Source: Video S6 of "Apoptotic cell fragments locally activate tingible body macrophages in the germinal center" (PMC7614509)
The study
The authors use intravital two-photon microscopy and reporter mice to study the origin and behaviour of macrophages in lymph node B cell follicles.

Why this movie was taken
A chosen region of interest (ROI) in a primary follicle of a living, anaesthetised CD169-Tom mouse was irradiated with near-infrared laser light (800 nm, 90 s in total) to induce B cell death. Mice were first given CSF1R blockade to deplete subcapsular sinus macrophages. Red is tdTomato in cells that have expressed CD169 and their progeny, including follicular macrophages. Grey is anti-CD157-CF680, labelling follicular stroma; loss of this signal was used to mark the photodamaged ROI. B cells have no colour in the printed legends seen. The movie is in labelled sections, including (A) a 3D view (scale bar 100 µm) and (C) a red-only zoom (scale bar 20 µm). Stacks were typically 75-120 µm deep with 3 µm steps, taken every 30 s. The printed clock (18:23:43 in the last frame) looks like time of day, but this is not stated.

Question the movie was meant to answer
Do macrophages in the follicle change in shape or behaviour after targeted photodamage, and if so how, where and when?

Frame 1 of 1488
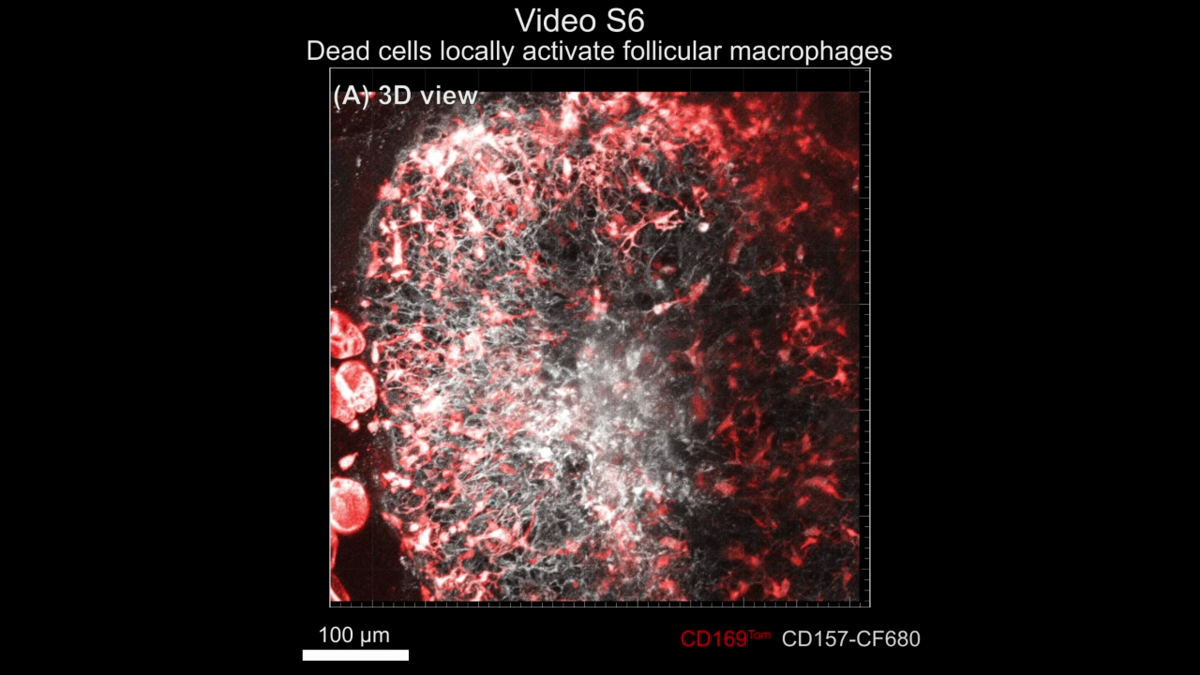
A lymph node follicle is a dense crowd of migrating B cells, unlabelled here, moving over a fixed stromal scaffold. The stroma, marked by anti-CD157, forms a fine mesh that becomes dense and hazy toward the middle of the tissue, probably where stromal processes are most tightly packed. Among its strands sit cells of the CD169 lineage, carrying tdTomato. Many have elongated or branched bodies, as expected of resident macrophages that sample their neighbours with processes. Because tdTomato records past CD169 expression, it cannot by itself separate follicular macrophages from other cells of that lineage. CSF1R blockade was used to remove subcapsular sinus macrophages, but many labelled cells remain, including near the node's curved edge. The large round bodies outside that edge are probably fat cells.

In germinal centres, tingible body macrophages clear dying B cells before their contents leak out. A primary follicle has little such death, so killing B cells with a laser tests whether its macrophages can respond, and whether only those near the corpses do so.

For now, the stromal mesh is extensive but uneven. I can't call its CD157-poor patches damage, because natural gaps or depth could also explain them. One still shows macrophage shape, not behaviour, so no response can be judged yet.

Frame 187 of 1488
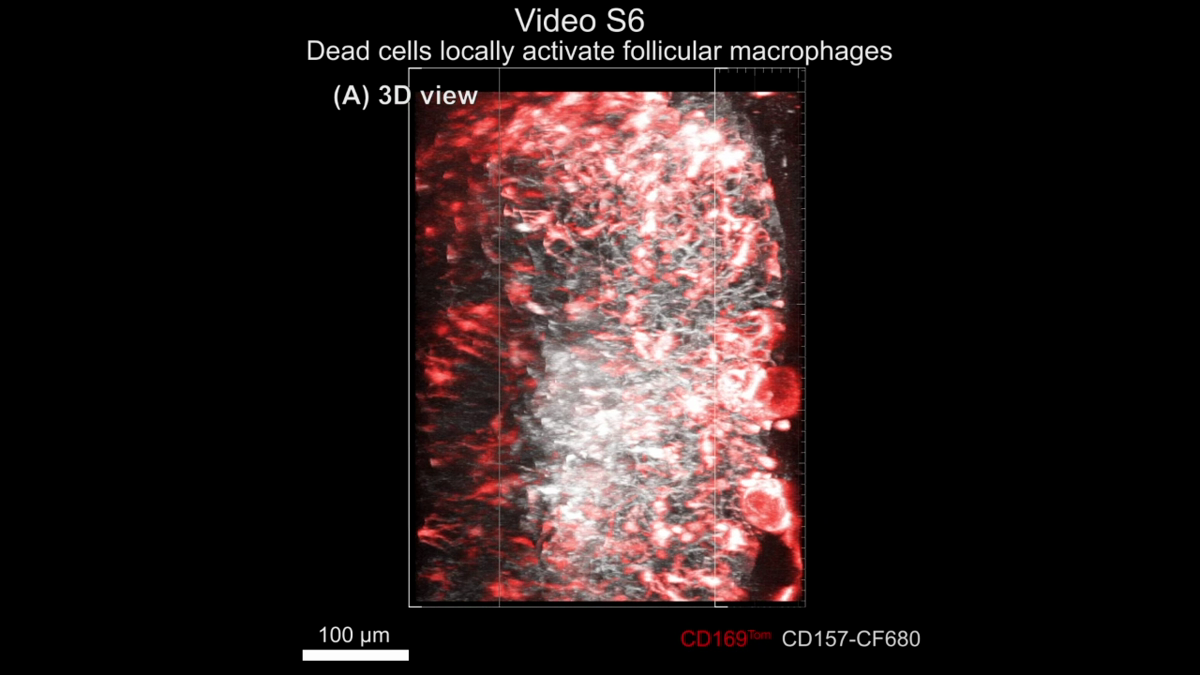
The follicle itself shows no change here: the volume is being turned, and the same branched CD169-lineage cells and stromal gaps return in mirror image from behind, so this is probably a single time point. No macrophage response can be read from it.

The turn does show how the tissue is built. The CD157-positive stroma and tdTomato-positive cells form a slab roughly 100 µm thick, with labelled cells at many depths, so macrophages are probably within reach of B cells dying at different levels. Their apparent stretching in oblique views is largely axial blur, not polarisation. The dense CD157 zone gives way fairly abruptly to a CD157-poor region that still holds many tdTomato-positive cells, perhaps tissue beyond the follicle. The smaller CD157-poor patch around the large branched cells persists from both faces, so it is probably not just a viewing-angle effect, but without a before-and-after comparison it could be either a natural gap or the irradiated ROI.

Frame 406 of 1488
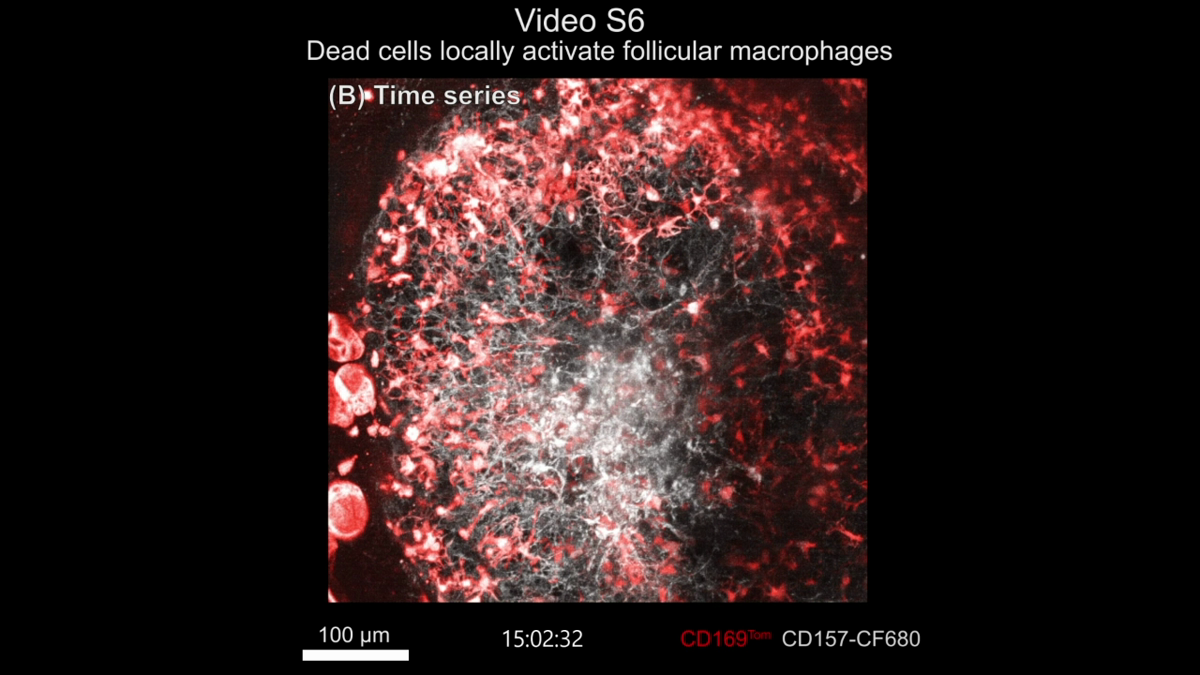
The follicle gains a local stromal lesion between 14:26 and 15:02, a gap in which the movie shows no new images, so the laser was probably used then. The ROI, about 50 by 40 µm, is drawn on a held image from 14:26. At that time CD157 inside it was still about 0.65 as bright as the stroma just around it, the same as at 13:58. At 15:02 it is only about 0.42 as bright, while mesh elsewhere is no dimmer, so the damage looks local. B cells probably died there, but they are unlabelled and their death isn't seen.

This patch already held fewer strands and a dark hole before irradiation. Both readings I left open therefore apply: the pocket is part natural gap, part lesion, and neighbouring CD157-poor tissue lies outside the ROI.

CD169-lineage cells border the pocket, especially on its far side from the dense CD157 zone, but its core is nearly free of tdTomato before and after, and no clear inward convergence is visible. Macrophages could still be detecting corpse-derived signals or extending fine processes that this wide view misses. The imaged depth also changed across the gap, and small shifts of tdTomato-positive cells occur far from the ROI, so they aren't damage-specific.

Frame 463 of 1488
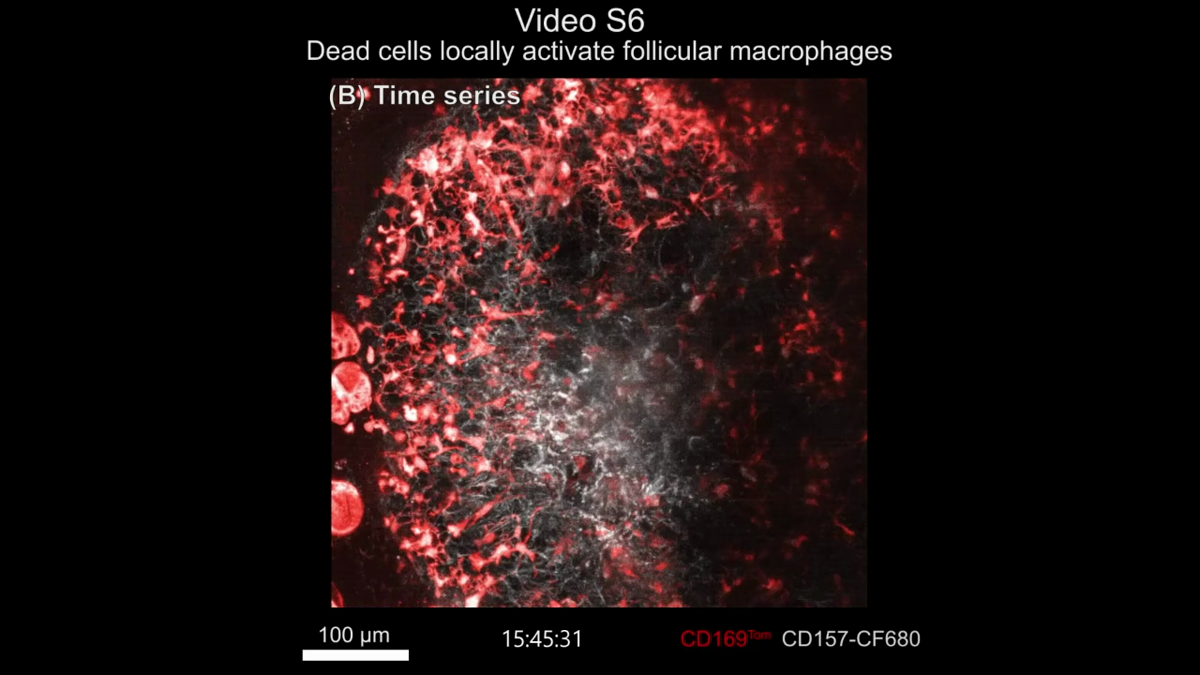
One macrophage at the lesion's margin-facing edge has sent a thin, beaded arm about 25 µm into the pocket by 15:45, probably by actin-driven extension toward corpses or debris. There is still no collective move. The rest of the pocket's core stays nearly free of tdTomato, and the large branched cells on its far border keep roughly their positions and shapes. A single arm could be ordinary surveillance that happens to point inward, so this is only a first hint of a response.

The stroma's CD157 signal declines gradually well beyond the ROI, and deeper tdTomato-positive cells dim too, while those near the node's edge stay bright. Tissue drift or loss of imaging depth, with some antibody bleaching, explains this better than spreading stromal death, so late CD157 loss alone no longer marks damage. The arm stands out despite this dimming, so lost depth doesn't explain it.

Far from the ROI, elongated macrophages hold their places while their processes change modestly, which probably reflects ordinary surveillance. That is the baseline a local response must exceed.

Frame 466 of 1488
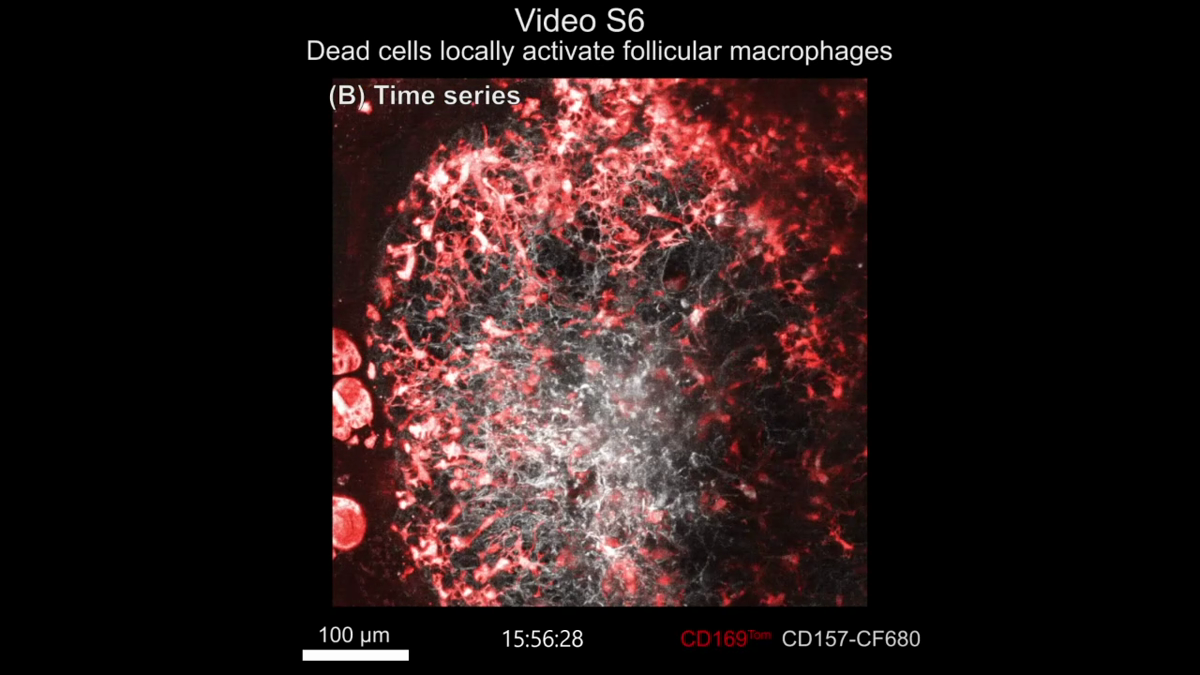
The follicle's stroma and macrophages outside the lesion are still in place. Between these frames, CD157 mesh and deep tdTomato-positive cells reappear together across the tissue. The clock jumps about 11 minutes over only three frames, so imaging was probably paused and refocused. This supports lost depth over stromal death as the cause of the earlier fading, and it makes the antibody bleaching I suggested a minor factor at most.

The recovery also makes the remaining gap more informative. The pocket's core stays poor in both CD157 and tdTomato while fine stromal strands surround it, as expected if photodamage removed a small volume of scaffold and spared its border.

The large branched macrophages on the far border keep their positions, and their processes look richer. Macrophages elsewhere sharpen too, so I can't call this activation. A nearby oval space, rimmed by CD157 and holding some tdTomato signal, may be a vessel; its faint rim was already present, so it isn't clearly new damage.

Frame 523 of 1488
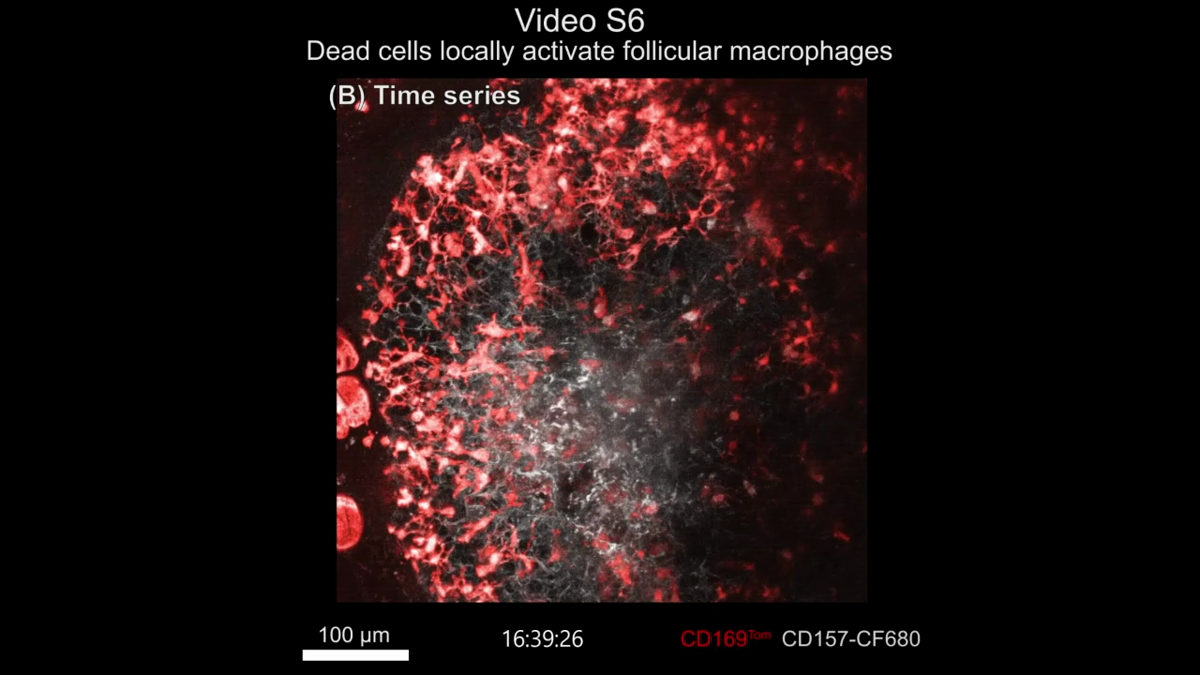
Macrophages bordering the lesion are now remodelling more visibly, though only a few stand out. A tdTomato-positive column already runs along the edge nearest the node's margin at 15:56, thickens and grows lobes between about 16:10 and 16:19, and persists to 16:39. On the side toward the dense CD157 zone, small labelled fragments give way to a compact, rounded body with a short process pointing toward the pocket. These could be macrophages enlarging or drawing in processes as they engage corpses, but I can't see any engulfment, because the B cells are unlabelled. The pocket's core still hasn't filled.

Depth remains a serious alternative. CD157 and deep tdTomato-positive cells fade together again while cells near the margin stay bright, as before the refocusing, and some macrophages well away from the lesion also look thicker. The change is therefore a candidate local response. The persistence of these two border cells while similarly deep tissue dims makes simple fading an unlikely explanation, but drift could have brought them into view.

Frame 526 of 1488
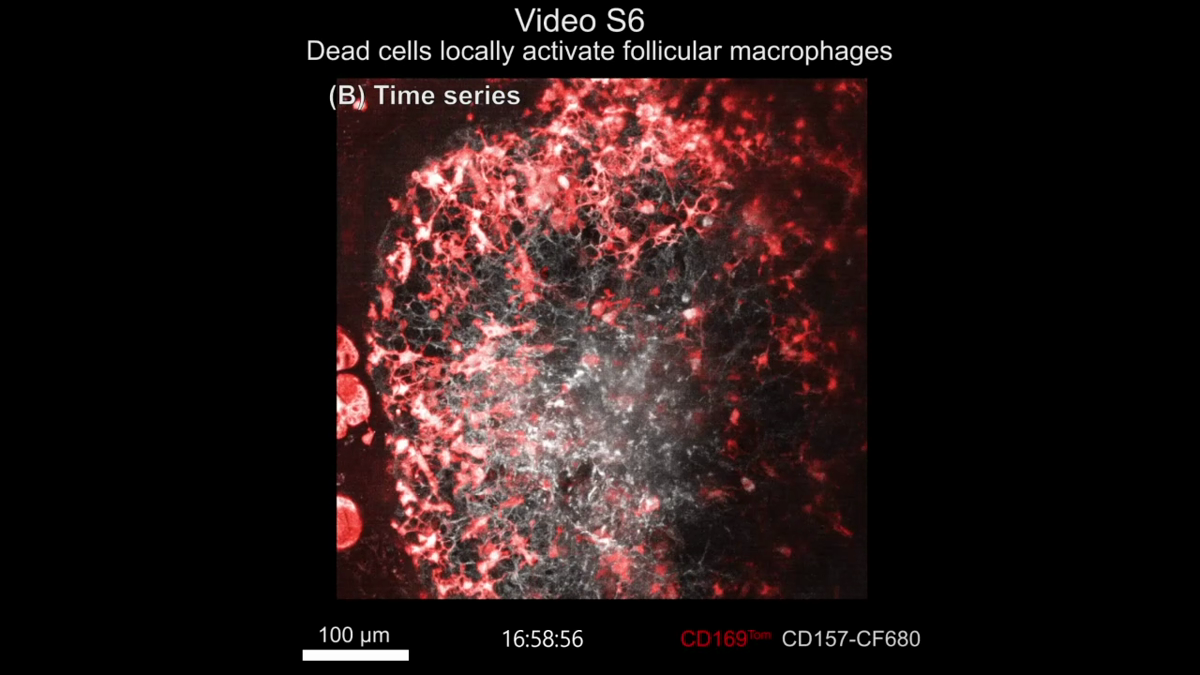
Macrophages at the lesion border now look more convincingly responsive. The thick column at the edge nearest the node's margin persists, broader and more ragged, with faint tdTomato strands reaching from its lower part along the pocket's border. On the side toward the dense CD157 zone, the single compact body has become a small group of bodies with short processes. These cells are probably extending and thickening as they contact corpses or debris, though no engulfment can be seen.

The clock jumps about 19 minutes, and CD157 mesh and deep tdTomato-positive cells recover together, so imaging was probably refocused again. Some of the new group may therefore have been uncovered rather than recruited. The column, however, survives this depth change, which weakens drift as its explanation.

Fine stroma again outlines the pocket, whose core remains largely free of macrophages. A small tdTomato-positive body just inside, beside the column, could be a process tip or fragment. Any response so far is at the border, without mass infiltration.

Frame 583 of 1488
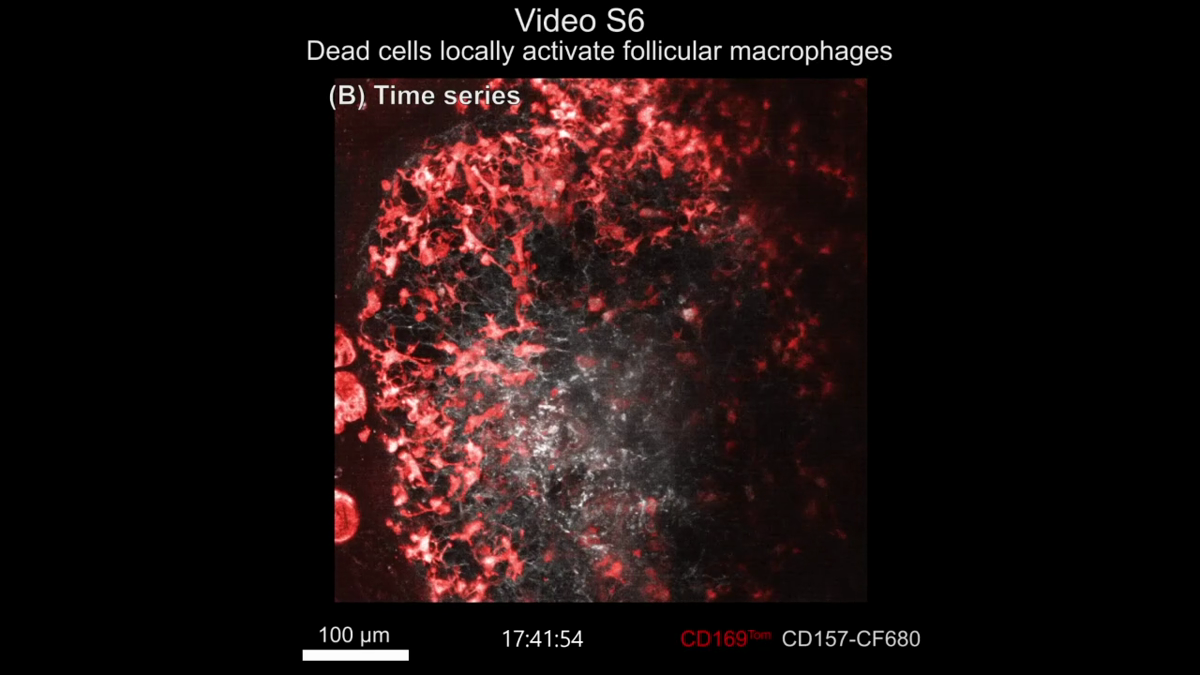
Macrophages along the lesion's margin-facing border keep remodelling rather than simply enlarging. Between 16:59 and 17:21 the thick, ragged column becomes slimmer and more branched, with an arm toward a neighbouring labelled cell. Short side processes appear near 17:28, and by 17:42 a chain of rounded bodies almost links it to the large macrophages below. This probably reflects processes extending and retracting as cells contact debris, though migrating cells or fragments could also form the chain. The column persists through changing depth, but I'd correct my emphasis on thickening, which wasn't sustained.

Toward the dense CD157 zone, the bordering cells change shape repeatedly, including an elongated form pointing toward the pocket near 17:12, then leave one compact body and a faint streak. Deep tissue dims again from about 17:35, so this loss needn't be retraction.

On the far side, tdTomato-positive pieces lie inside the pocket from about 17:03 to 17:19, in line with the branched cells there, and the pocket is clear of them by about 17:26. They leave before most of the dimming, so they are probably one process reaching in and withdrawing, not infiltrating cells. Engulfment remains unseen.

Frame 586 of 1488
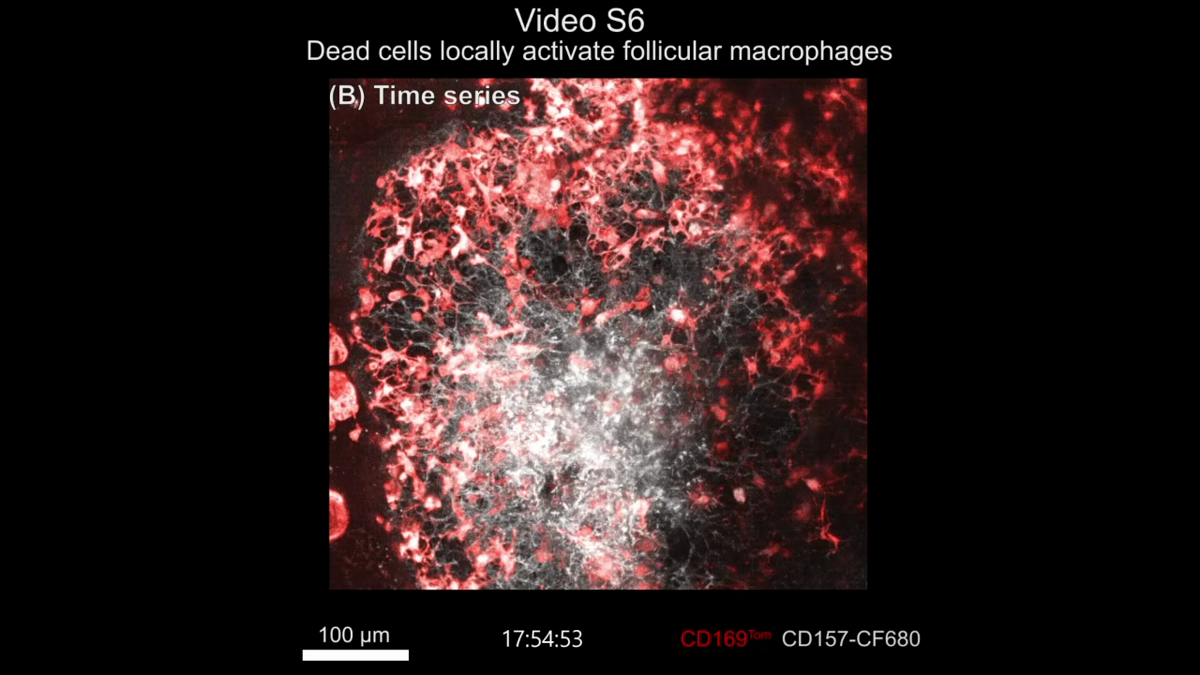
Macrophages at the lesion border persist, but this interval mainly restores the view of deeper tissue. CD157 mesh and tdTomato-positive cells brighten together across the follicle, including far from the lesion, over a 13-minute clock jump. As with the earlier jumps, refocusing explains this better than stromal regrowth or a wave of macrophage recruitment.

Toward the dense CD157 zone, the faint streak returns as a thick, elongated cell beside the compact body, which supports the earlier caution that its fading wasn't retraction. Along the margin-facing border, the column remains but stands out less, as slender strands and a few bodies, so some of its earlier prominence may have depended on depth. I'd therefore treat the near-continuous chain as weaker evidence for remodelling.

Fine CD157 strands now reach into parts of the pocket around smaller dark spaces, suggesting that its apparent size was partly depth-dependent. Its core still lacks a macrophage cluster, so any response remains confined to the border, and engulfment is unseen.

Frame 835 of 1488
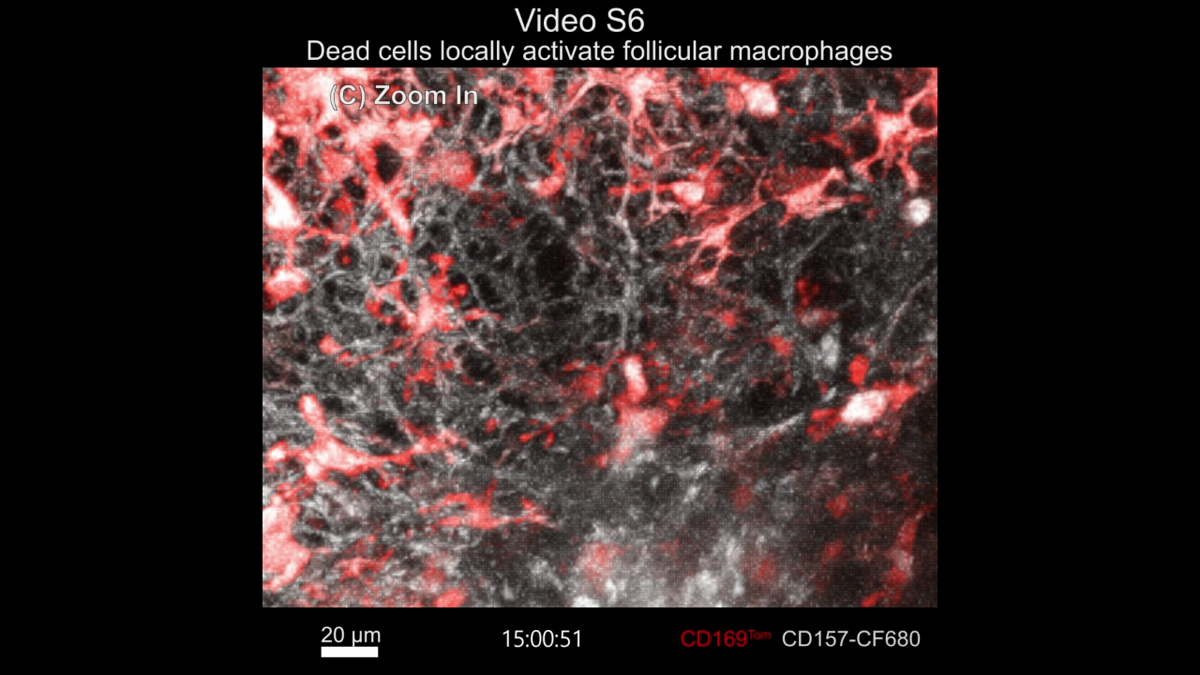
Close to the lesion site, macrophages at rest hold position while adjusting their processes, which gives a pre-damage baseline at higher magnification. The movie has returned to the start, so this is not a later phase. In the last wide view (18:26) the pocket's core still holds no macrophage cluster.

From 13:58 to 14:26, the star-shaped cell at the ROI's corner keeps its body in place while its short arms rearrange, and a thin process lies along the border. The large branched cells on the far side and the compact cell toward the dense CD157 zone barely move. A cell farther toward the margin also reshapes its arms, so this looks like ordinary surveillance. The next image, stamped 15:00, matches 14:26 closely in both stroma and cells. It was probably taken just before the imaging gap, before the laser acted, so it can't show that macrophages ignored damage for half an hour.

A CD157-poor patch with a dark hole already exists at 13:58, and the strands still crossing the ROI in the 15:00 image are probably undamaged stroma. The vessel-like oval is also present at 13:58, before the ROI is marked, so it is probably natural.

